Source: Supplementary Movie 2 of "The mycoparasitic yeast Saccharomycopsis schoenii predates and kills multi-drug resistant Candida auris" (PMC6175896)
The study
The authors mix Saccharomycopsis schoenii, a yeast from a genus with known mycoparasitic members, with clinical isolates of Candida species, mainly the human pathogen Candida auris, and follow the mixed cells by live microscopy.

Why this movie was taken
It is one of the time-lapse recordings of the basic co-culture. S. schoenii (dimorphic) and C. auris NCPF8985#20 (ovoid cells, a multi-drug resistant isolate) were grown to log phase, washed, stained, mixed in roughly equal numbers and placed on a pad of minimal SD medium without methionine, with 1% agarose. Top panel: DIC. Bottom panel: fluorescence from a spinning disk confocal, with Calcofluor White (CW, cyan; chitin-rich cell walls and septa) and propidium iodide (PI, red; nucleic acids of cells with a compromised membrane). Arrowheads were added by the authors: open in the top panel, filled in the bottom panel. The printed clock runs from 0 to 120 min; 217 frames, so about 33 s apart if evenly spaced. Scale bar 5 µm.

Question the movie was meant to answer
What happens, if anything, to the shape and staining of cells of the two species when they are in contact, where, and when?

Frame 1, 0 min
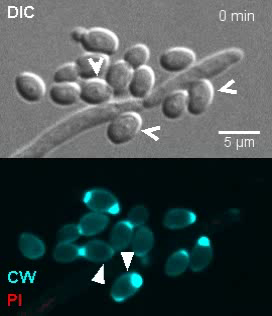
Two yeasts share this pad. The long filament is Saccharomycopsis schoenii, growing as elongated cells joined at a constriction, and the ovoid cells around it are Candida auris. A budding yeast is held in shape by turgor pressing its plasma membrane against a glucan, mannoprotein and chitin wall, with chitin concentrated where mother and bud separate. Calcofluor shows this in C. auris: bright caps at cell poles and bands between paired cells probably mark bud scars and septa, over a thinner wall outline. The S. schoenii filament barely stains, apart from faint signal near its tip and the constriction, so its wall exposes little Calcofluor-binding chitin or took up less dye.

S. schoenii cannot assimilate sulfate, and methionine starvation, as on this medium, favours predation (PMC11392346). Against S. cerevisiae it drives in a penetration peg that is rich in chitin and stains strongly with Calcofluor (PMC11392346). A new Calcofluor spot where the two species touch could therefore be a peg, or a change in the prey wall. Propidium iodide entry would report membrane failure, and DIC a loss of turgor.

At present the C. auris cells look plump and smooth, one carries a small bud, and none shows clear propidium iodide signal, so their membranes appear intact. Several, including the three the authors mark, already lie against or very near the filament. No penetration or collapse is visible yet, and the bright polar caps should not be mistaken for attack sites.

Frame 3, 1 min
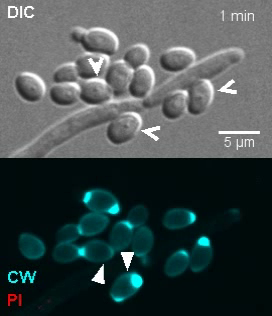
Neither species visibly changed in this first minute, so touching the filament does not by itself cause immediate damage to C. auris. The marked cells keep their plump outlines, meaning turgor is still held. No cell fills with propidium iodide, so their membranes still exclude the dye. The faint propidium iodide flecks over the S. schoenii filament are too weak and patchy, and flicker too much between frames, to suggest that its membrane has failed.

The Calcofluor caps and septal bands keep their places and shapes, as expected if they are chitin laid down in earlier divisions, and no new spot has formed where the C. auris cells meet the filament. If S. schoenii is going to attack, it probably first has to build a penetrating outgrowth and weaken the prey wall locally, which should take longer than a minute. This interval therefore serves as the baseline for intact cells in contact.

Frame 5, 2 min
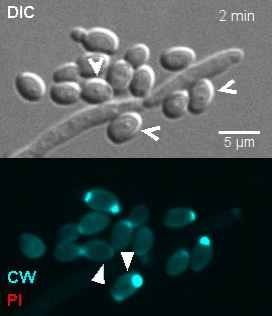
Neither species has visibly responded to the contact yet. All three marked C. auris cells keep their full, rounded outlines against or beside the S. schoenii filament, so they still hold turgor, and none fills with propidium iodide, so their membranes remain closed. Small granules inside some C. auris cells look repositioned, which probably reflects ordinary movement in a fluid cytoplasm, although a change of focus could contribute.

The polar caps and septal bands have not lost chitin in any way that can be tied to attack: Calcofluor signal dims and cell rims soften in cells touching the filament and in those away from it, which fits focal drift, perhaps with some bleaching. Local wall digestion by S. schoenii should instead alter the prey wall at the contact, and no new Calcofluor spot or outgrowth appears there. Any preparation for attack is still below what these stains and DIC can reveal.

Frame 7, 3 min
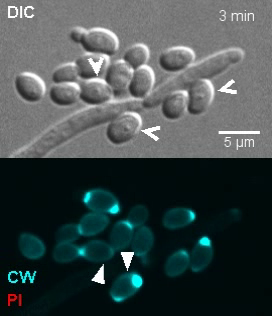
Neither species has visibly changed by 3 min. The marked C. auris cells still hold turgor beside the S. schoenii filament, with no dent, collapse or propidium iodide filling, and S. schoenii shows no outgrowth toward them.

The C. auris walls now show as thin Calcofluor rims around darker interiors, in cells touching the filament and in cells away from it. A shared change like this means the optical section probably cuts nearer the cells' middle, not that the cells added chitin. The rims' return also supports focal drift over wall loss or bleaching as the reason they softened earlier, and makes focus a likelier cause of the apparent granule movements. The clearer view strengthens the negative result: the walls look continuous where they can be resolved, and no new Calcofluor spot has formed on the sides facing S. schoenii. Local wall thinning or enzyme release could still go undetected with these stains.

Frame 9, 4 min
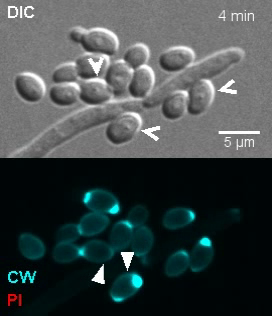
Neither species has visibly changed by 4 min: the marked C. auris cells stay plump beside the S. schoenii filament, exclude propidium iodide and show no new Calcofluor spot where they face it. The slightly weaker Calcofluor signal is shared by touching and non-touching cells, so it does not suggest local wall digestion.

The budding C. auris cell helps in reading the stain. Its bright patch lies at the bud neck, where budding yeasts typically build a chitin ring, while the bud itself is almost unstained. The bud's wall probably contains little chitin, or grew after the cells were stained. If the second is true, and little free dye remains on the pad, wall made during the movie could stay dim. The absence of new Calcofluor signal is therefore weaker evidence against wall remodelling than the smooth outlines and propidium iodide exclusion are against collapse or membrane failure.

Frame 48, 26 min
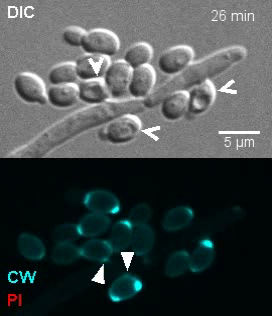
Two of the three marked C. auris cells now hold a large, round, vacuole-like body, and have probably entered the first stage of dying. In other work S. cerevisiae attacked by S. schoenii first becomes vacuolated and only then shrinks (PMC6508603). The body appears at about 17–18 min in the cell near the filament tip and at 22–23 min in the one above the filament. In DIC it resembles a dent, but the Calcofluor outlines keep their widths, about 2.8 and 3.2 µm, so neither wall has collapsed. The third cell is still plump and carries a young bud, but its interior turns ring-like from about 24 min. None fills with propidium iodide.

Where the cell above meets S. schoenii, a Calcofluor spot rises from about 20 min and more than doubles relative to an unmarked neighbour by 26 min. It is probably a chitin-rich penetration peg, although its shaft is not resolved and prey wall repair could add to it. A patch that brightened earlier on the same cell faces another C. auris, so it does not mark this contact. The old bright cap of the cell near the tip could hide a peg.

Unmarked cells have budded or enlarged their buds, so general starvation or phototoxicity is an unlikely cause. The S. schoenii tip, after advancing about 0.3 µm in 20 min, has almost stopped.

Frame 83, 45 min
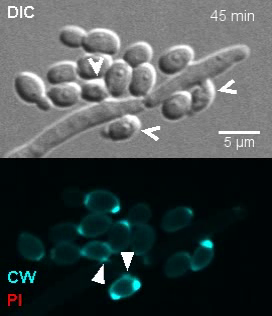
All three marked C. auris cells have now collapsed. Their vacuole-like bodies disappear or rearrange abruptly, at about 27–28 min in the cell near the filament tip and 34–35 min in the cells above and below the filament, and the walls then draw in over several minutes. Stained widths fall from about 2.8 to 2.4 µm, 3.2 to 2.3 µm and 2.8 to 2.5 µm respectively. A sudden internal change followed by shrinkage fits turgor loss through a breach; uptake of contents by S. schoenii may contribute but is not traced. None fills with propidium iodide.

The cell below gained its own Calcofluor spot facing S. schoenii, faint at 26 min and clear by about 30 min. In both cells where a probable peg can be seen, it therefore precedes shrinkage. Later the whole outline of each brightens too, as expected if a shrinking wall becomes denser.

The S. schoenii tip, nearly still since about 20 min, resumes growth at about 37 min, just after the last collapses, and reaches about 40 nm/min. In attacks on S. cerevisiae, S. schoenii also pauses daughter-cell growth and resumes it after the kill (PMC11392346), so this fits, though one filament cannot prove it.

Other C. auris touching the filament remain plump and the far-left cell keeps enlarging its bud, so contact alone is not sufficient.

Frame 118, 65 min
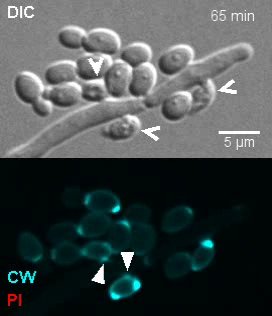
The three marked C. auris cells are not recovering, and the one near the filament tip is starting to let propidium iodide in. A faint signal rises inside it from about 60 min, roughly 30 min after it collapsed, so its membrane held out most of the dye until then. The other two show no sustained signal yet, although the absence of dye does not show that they are alive.

Their outlines change little, but their contents keep degrading. The cell above the S. schoenii filament has a coarse, ring-like interior by 61 min, the one below has become more granular, and the one near the tip looks patchier. Breakdown of organelles and cytoplasm is probably under way, though DIC cannot separate self-digestion from digestion or uptake by S. schoenii. Calcofluor-stained walls and contact spots persist, so the attack does not dissolve the whole wall.

The far-left C. auris has greatly enlarged its bud, and the cell between it and the victim above the filament has started a new one. Damage remains selective, even beside a dying cell, which argues against a widely diffusing toxin. The S. schoenii tip advances about 0.5 µm in this interval, so the attacker is still growing, but it slows toward the end.

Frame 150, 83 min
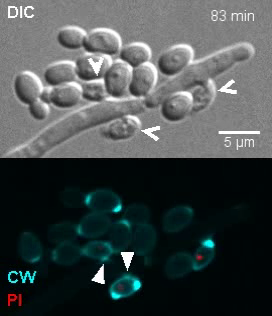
All three attacked C. auris cells are now losing their membrane barrier, while plump neighbours still exclude propidium iodide. The cell near the filament tip, faint at 65 min, brightens to a compact spot by 78 min. The cell below the filament gains a weaker spot from about 70–75 min, and the cell above shows only a trace at about 82–83 min. The spots probably mark nuclei, where DNA binds the dye.

Enough free dye was clearly left, so its earlier absence probably reflects membranes that still largely excluded it. Dye entry trails collapse by roughly 30–50 min. The cells above and below collapsed at about the same time yet stain some 10 min apart, so the lag varies. A shrunken prey cell can evidently keep much of its membrane barrier after losing turgor, perhaps because the breach is small or plugged by the attacker. The Calcofluor-stained walls persist as shells.

S. schoenii remains intact, but rounded, shifting bodies, probably vacuoles, are now clearer inside its filament. They could reflect nutrient uptake or simply ageing of the compartment. Its tip has barely advanced, while the far-left C. auris keeps its large bud.

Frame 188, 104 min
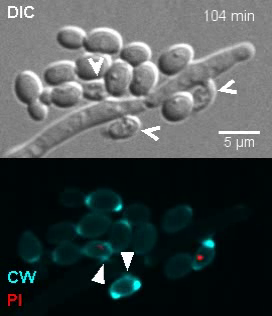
The three attacked C. auris cells are now dead or dying remnants, and one has lost its propidium iodide signal. The cell below the S. schoenii filament showed a faint spot at 83 min but is dark throughout 100–104 min, while the cell near the tip keeps its compact spot and the one above has gained a slightly clearer one. Bleaching alone should have dimmed all three, so its stained nucleic acid has probably been degraded, or its nuclear remnant has left the thin confocal section. Membrane repair is unlikely in a cell whose contents remain coarse and shrunken. Propidium iodide is therefore a transient marker here, and a single late time point would miss this victim.

The Calcofluor-stained shells still persist. S. schoenii holds its shape with little tip growth, but its filament contains more distinct rounded bodies, consistent with enlarging vacuoles; whether these process prey nutrients remains unproven. Plump C. auris neighbours still exclude the dye, and no new cell has collapsed.

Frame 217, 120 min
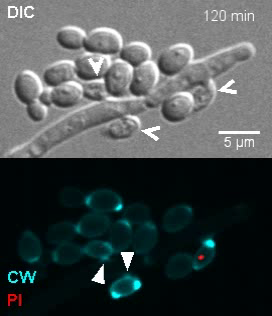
A second attacked C. auris cell has now nearly lost its propidium iodide signal. The cell above the filament, still faintly stained at 104 min, shows only a trace by 116 min and through 120 min, while the cell near the tip keeps its compact spot. Overall dimming does not explain this, because that spot keeps its strength. Nucleic acid breakdown is likely, though loss from the thin optical section remains possible.

The three Calcofluor-stained shells and their contact spots persist around coarse, shrunken contents, so death here empties or degrades the cell without dissolving its wall. Plump neighbours, some touching S. schoenii, still exclude the dye. One of them gains a Calcofluor patch on the pole facing away from the filament, without vacuolation or collapse, so a patch marks a probable attack only when it sits at the contact. The far-left bud has hardly grown, so survival no longer means obvious growth. S. schoenii keeps rearranging its probable vacuoles with almost no tip extension.

Overall, the sequence fits local, selective predation: contact, a probable chitin-rich peg with vacuolation of the prey, abrupt collapse, then late dye entry. The peg's shaft inside the prey and any nutrient transfer remain unseen.

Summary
Three C. auris cells touching an S. schoenii filament passed through the same stages of dying, while their plump neighbours kept their shape. A healthy yeast holds its form by turgor pressing the membrane against a glucan, mannoprotein and chitin wall. For the first few minutes contact caused no visible damage. Large vacuole-like bodies then filled the victims at full width: at 17–18 min near the filament tip, 22–23 min above the filament and from about 24 min below it. Calcofluor spots, probably chitin-rich penetration pegs, rose where S. schoenii met the cell above (from about 20 min) and the cell below (26–30 min). Collapse followed abruptly, at 27–28 min near the tip and 34–35 min in the other two. Propidium iodide entered at about 60, 70–75 and 83 min in the cells near the tip, below and above, and later faded in the last two, while the stained walls persisted. S. schoenii stayed intact; its tip advanced about 1.5 µm in all, nearly stopped at 20–36 min, and resumed at about 37 min.

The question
The movie answers most of it. Shape: 0 and 3 min show intact C. auris in contact, 26 min shows vacuolated but unshrunken victims, 45 min shows all three collapsed. Membrane: 65 min shows the first faint propidium iodide and 83 min shows it in all three. Wall: spots at the contact are visible at 26 min above and about 30 min below, before those cells shrink. Other work shows that S. schoenii pegs are chitin-rich and Calcofluor-bright (PMC11392346) and that S. cerevisiae prey vacuolate before shrinking (PMC6508603), so pegs are the best reading. The peg's shaft, the wall breach and nutrient transfer are not resolved, a bright cap could hide any peg near the tip, and there is no C. auris alone.

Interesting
First, several C. auris touching the filament survived for 120 min. In the study's longer movie, prey collapse one after another over nearly 3 h beside the same filaments, so survivors here may only be waiting. A competent site on S. schoenii or a resistant prey wall is also possible; in S. cerevisiae, some high-chitin mutants resist (PMC12857228). Scoring many contacts by filament position, prey age and bud stage, with wall-mutant prey, would separate these.

Second, propidium iodide lagged collapse by roughly 30–50 min, then faded in two victims. The peg may plug its own breach, and prey nucleic acids may later be degraded. I am confident of the lag, less so of degradation, because a remnant could leave the thin section. In a companion movie one collapsed cell never stains clearly in 120 min while the cell beside it stains ever more strongly, so the dye is an unreliable single endpoint. Z-stacks with a nuclear-tagged prey and a cytosolic reporter would test this.

Third, the tip stalled while the victims vacuolated and collapsed, then resumed. S. schoenii is known to pause daughter-cell growth during attacks on S. cerevisiae (PMC11392346), so growth machinery may be redirected to pegs; one filament only makes this suggestive. Polarity markers in S. schoenii would show it. Tip and C. auris bud growth later slow, by about 50 to 83 min depending on the cell; nutrient limitation or light damage could contribute, and monocultures, dimmer illumination and added methionine would separate them.

